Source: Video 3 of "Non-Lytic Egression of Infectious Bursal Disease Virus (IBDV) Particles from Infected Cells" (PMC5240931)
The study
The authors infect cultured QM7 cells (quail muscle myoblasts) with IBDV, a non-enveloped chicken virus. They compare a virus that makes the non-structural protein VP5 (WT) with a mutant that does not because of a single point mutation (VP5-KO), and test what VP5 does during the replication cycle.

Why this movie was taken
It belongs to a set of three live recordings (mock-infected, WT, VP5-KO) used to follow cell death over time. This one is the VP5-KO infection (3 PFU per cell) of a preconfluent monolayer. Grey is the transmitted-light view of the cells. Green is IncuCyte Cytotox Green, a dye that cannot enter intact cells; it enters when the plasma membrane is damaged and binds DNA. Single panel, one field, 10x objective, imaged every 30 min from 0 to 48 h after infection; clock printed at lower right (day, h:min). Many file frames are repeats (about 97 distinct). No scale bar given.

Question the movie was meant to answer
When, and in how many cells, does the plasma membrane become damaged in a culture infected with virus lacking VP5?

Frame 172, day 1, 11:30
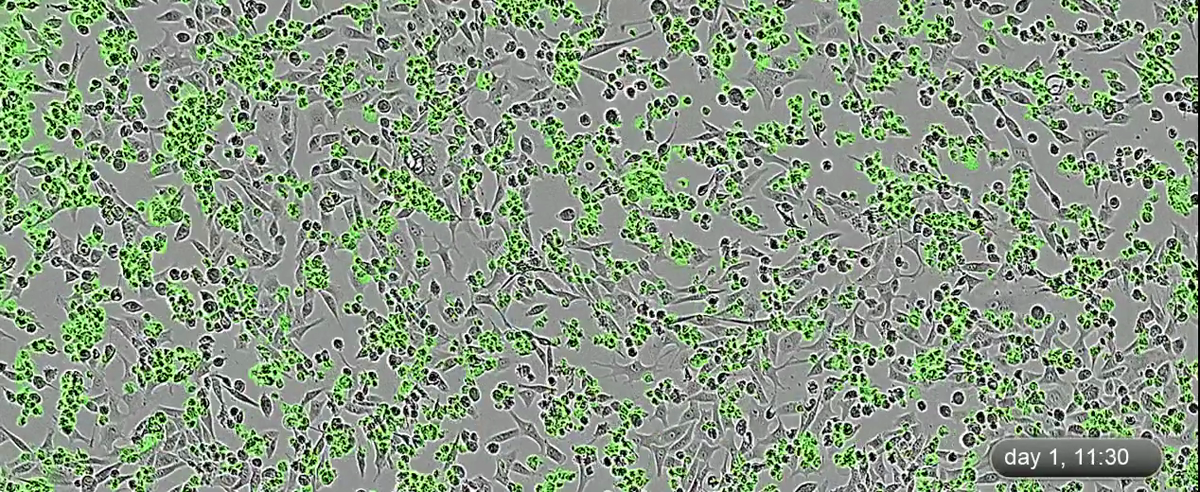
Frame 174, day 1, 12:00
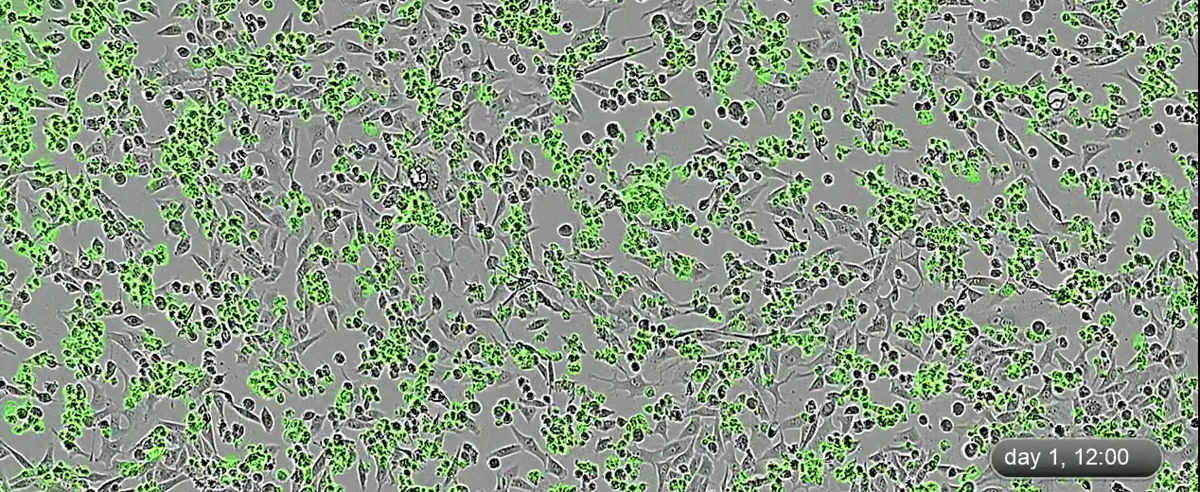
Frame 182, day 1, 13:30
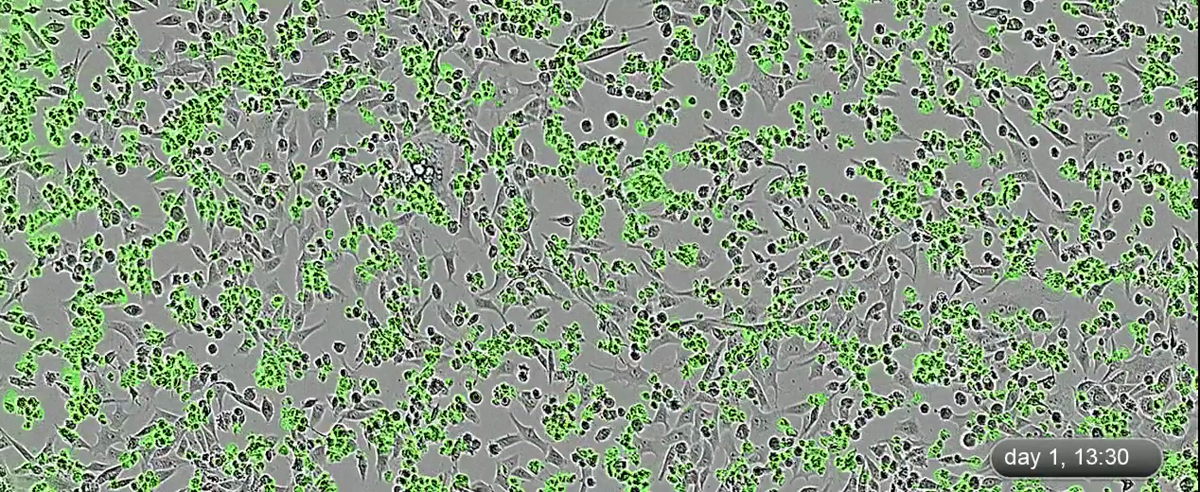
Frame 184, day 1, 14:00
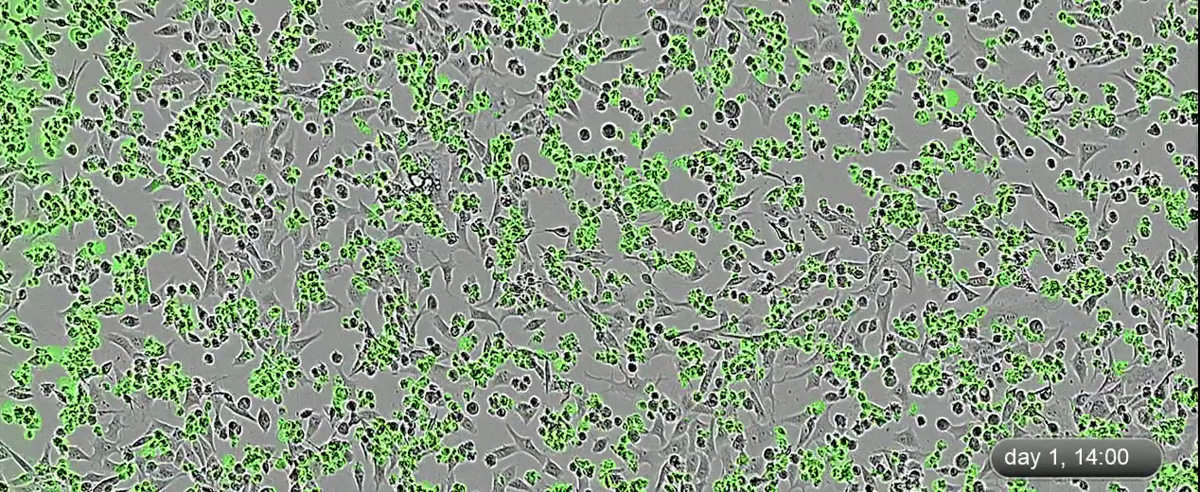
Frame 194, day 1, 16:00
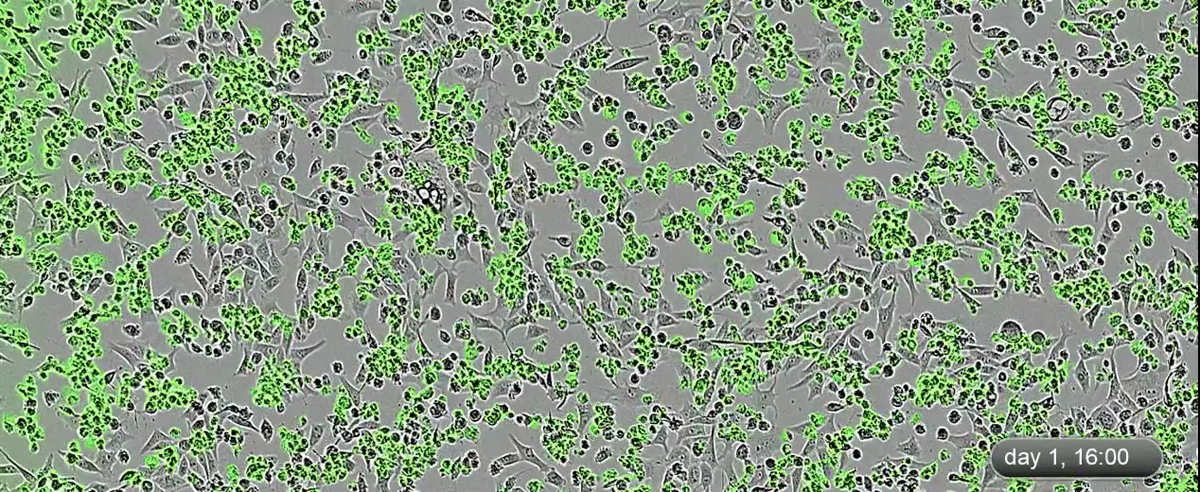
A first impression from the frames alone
A possible myotube carries large bright compartments for over 14 hours without losing its membrane barrier. Seen: bright compartments are distinct from about day 1, 9:30, become fewer and larger, then shrink slowly. The cell stays attached and shows no clear dye entry to 48 h, while most small neighbours round and rupture. Established: lytic death or blebbing usually ends in dye entry sooner, and IBDV has been reported to enter cells by macropinocytosis. Inference: these may be long-lived vacuoles, either from fluid uptake with failed endosome processing or from a large non-professional phagocyte taking up the corpses pressed against it. The second idea would explain why they appear after corpses collect there and later shrink. Slow surface blebs or a partly repaired cell are not excluded.

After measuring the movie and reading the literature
One large cell keeps bright bubbles, excludes dye
In a muscle-cell culture being killed by a chicken virus, one very large cell carried a cluster of bright bubble-like compartments for at least 14 hours without visible entry of the death dye, whereas two other large granular cells that formed such compartments took up the dye four to five hours later.

Untested first: nothing in these movies shows whether the bright compartments are inside the cell, whether the cell is infected or multinucleated, or what the compartments contain. The claim kept is a description of one cell.

That cell is broad and granular, much larger than neighbouring myoblasts, and recognisable in the VP5-KO movie from about 3 h. It stays flat while most neighbours round up and stain. At 31.5-32 h bright bodies appear at its edge, where rounded cells and a green corpse clump lie against or over it; by 34 h there are two large dark-rimmed compartments. The cluster remains in every distinct frame to 48 h. Number rises to about 41-42 h, then falls; the largest core varies without a clear decline, so the reported slow shrinkage is not supported.

The dye observation holds within the limits of one 10x projection. In two comparison cells green excess jumps from 17 to 66 and from 10 to 54 within half an hour and stays high. The target's compartment region ranges from 7 to 28, with a passing rise at 41-43 h beside green corpses, and its sheet from 3 to 14.

The count narrows the finding. Three large granular cells formed bright compartments, two in KO and one in WT; two of three took dye 4-5 h later, one of three did not in at least 14 h. Lack of VP5 is not required. Even the duration is less striking than it seems: the second KO cell showed small lucent spots from 21 h and let dye in at 35 h. Rounded bodies with bright compartments occur in KO and also in mock, so bright compartments alone do not mark infection. Broad mock cells showed none in the sheets viewed, but were not counted.

Late vacuolation fits the recurrence, and vacuoles are a listed cytopathic sign of IBDV in another cell line. Corpse uptake fits the place and moment of appearance, and mouse muscle cells are known to engulf dead cells, but engulfment was never seen and green in the compartments is too erratic to count. Blebs or ghosts lying on the cell remain possible. Failed endosome processing after fluid uptake cannot be tested here.

The source paper uses these recordings for pooled death curves and stills; the electron micrographs opened show far smaller vesicles. I found no mention of single giant cells. This is a real, modest, one-cell observation of a known kind, worth a corpse label and optical sections before any claim of mechanism.

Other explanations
1. Corpse uptake into phagosomes (about 25%; no test available). For: at 31-33 h a green corpse clump and refractile bodies lie within the cell outline where compartments open; in the WT cell a green body lies within the contracted outline at 34.5-37 h; dead-cell uptake by cultured mouse muscle cells is published. Against: no engulfment seen; corpses touch most survivors by then; one projection cannot separate inside from on top. Green in the largest core is no help: it varies from 3 to 44 over 32-48 h, with high values both early (44 at 33.0 h, 29 at 34.5 h, 42 at 40.0 h) and late, and low ones late (5.6 at 45.5 h), as merging with nearby green halo would give.
2. Surface blebs, or swollen ghosts lying on the cell (about 25%). For: rounded bodies with similar bright compartments in KO and mock. Against: the cluster stays with this cell and keeps shared thick rims for hours.
3. Permeable but dye-poor cell (about 5%). Against: comparison cells brighten 3.9- and 5.4-fold in 30 min. Small or slow leakage is not excluded.
Halo and sharpening exaggerate the rims but do not account for one persistent cluster. A size-and-rim detector found cores of at least 45 px after 35 h only at this site, but missed it in 3 of the 14 hourly frames from 35 to 48 h and missed the WT compartments, so its blanks are weak evidence.

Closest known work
Nearest opened: PMC5694579 (only the abstract passage was returned): IBDV in BGM-70 cells causes rounding, granulation and cytoplasmic vacuoles. Same virus and sign; it differs in cell line, and that passage gives no single-cell timing with dye. Left as new: the time course in one quail cell, at least 14 h with dye kept out.
PMC12897927 (opened): mouse C2C12 myotubes containing engulfed dead thymocytes; no virus, and no long-lived bright vacuoles in the passages read.
PMC10684882 (opened): C2C12 cells engulf apoptotic and necrotic cells, less after differentiation; no virus in the passages read.
PMC7212415 (opened): fish nodavirus causes fusing, enlarging lysosome-derived vacuoles tied to death; other virus and cells.
Not opened, listing only: PMC11581322 and PMC4355371 (viral vacuolization), PMC4401730 (VP5 binds phosphoinositides).

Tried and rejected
Early blob detectors depended on halo and merging and are not used for counts; one script returned nothing. Lack of VP5 as a requirement was rejected because a WT cell forms compartments. Slow shrinkage was not supported. Green cores as a sign of engulfed contents were dropped: the values scatter early and late. Other cells inspected and not counted among the 3: WT x 844 and x 555 (granular, rounded, dye at about 26 h and by 23 h, no large bright compartments), KO x 143 (contracts about 30 h, no lasting compartments), KO x 789 (small thin cell), KO x 1054 (rounded body). No scale bar, so no micrometre sizes.

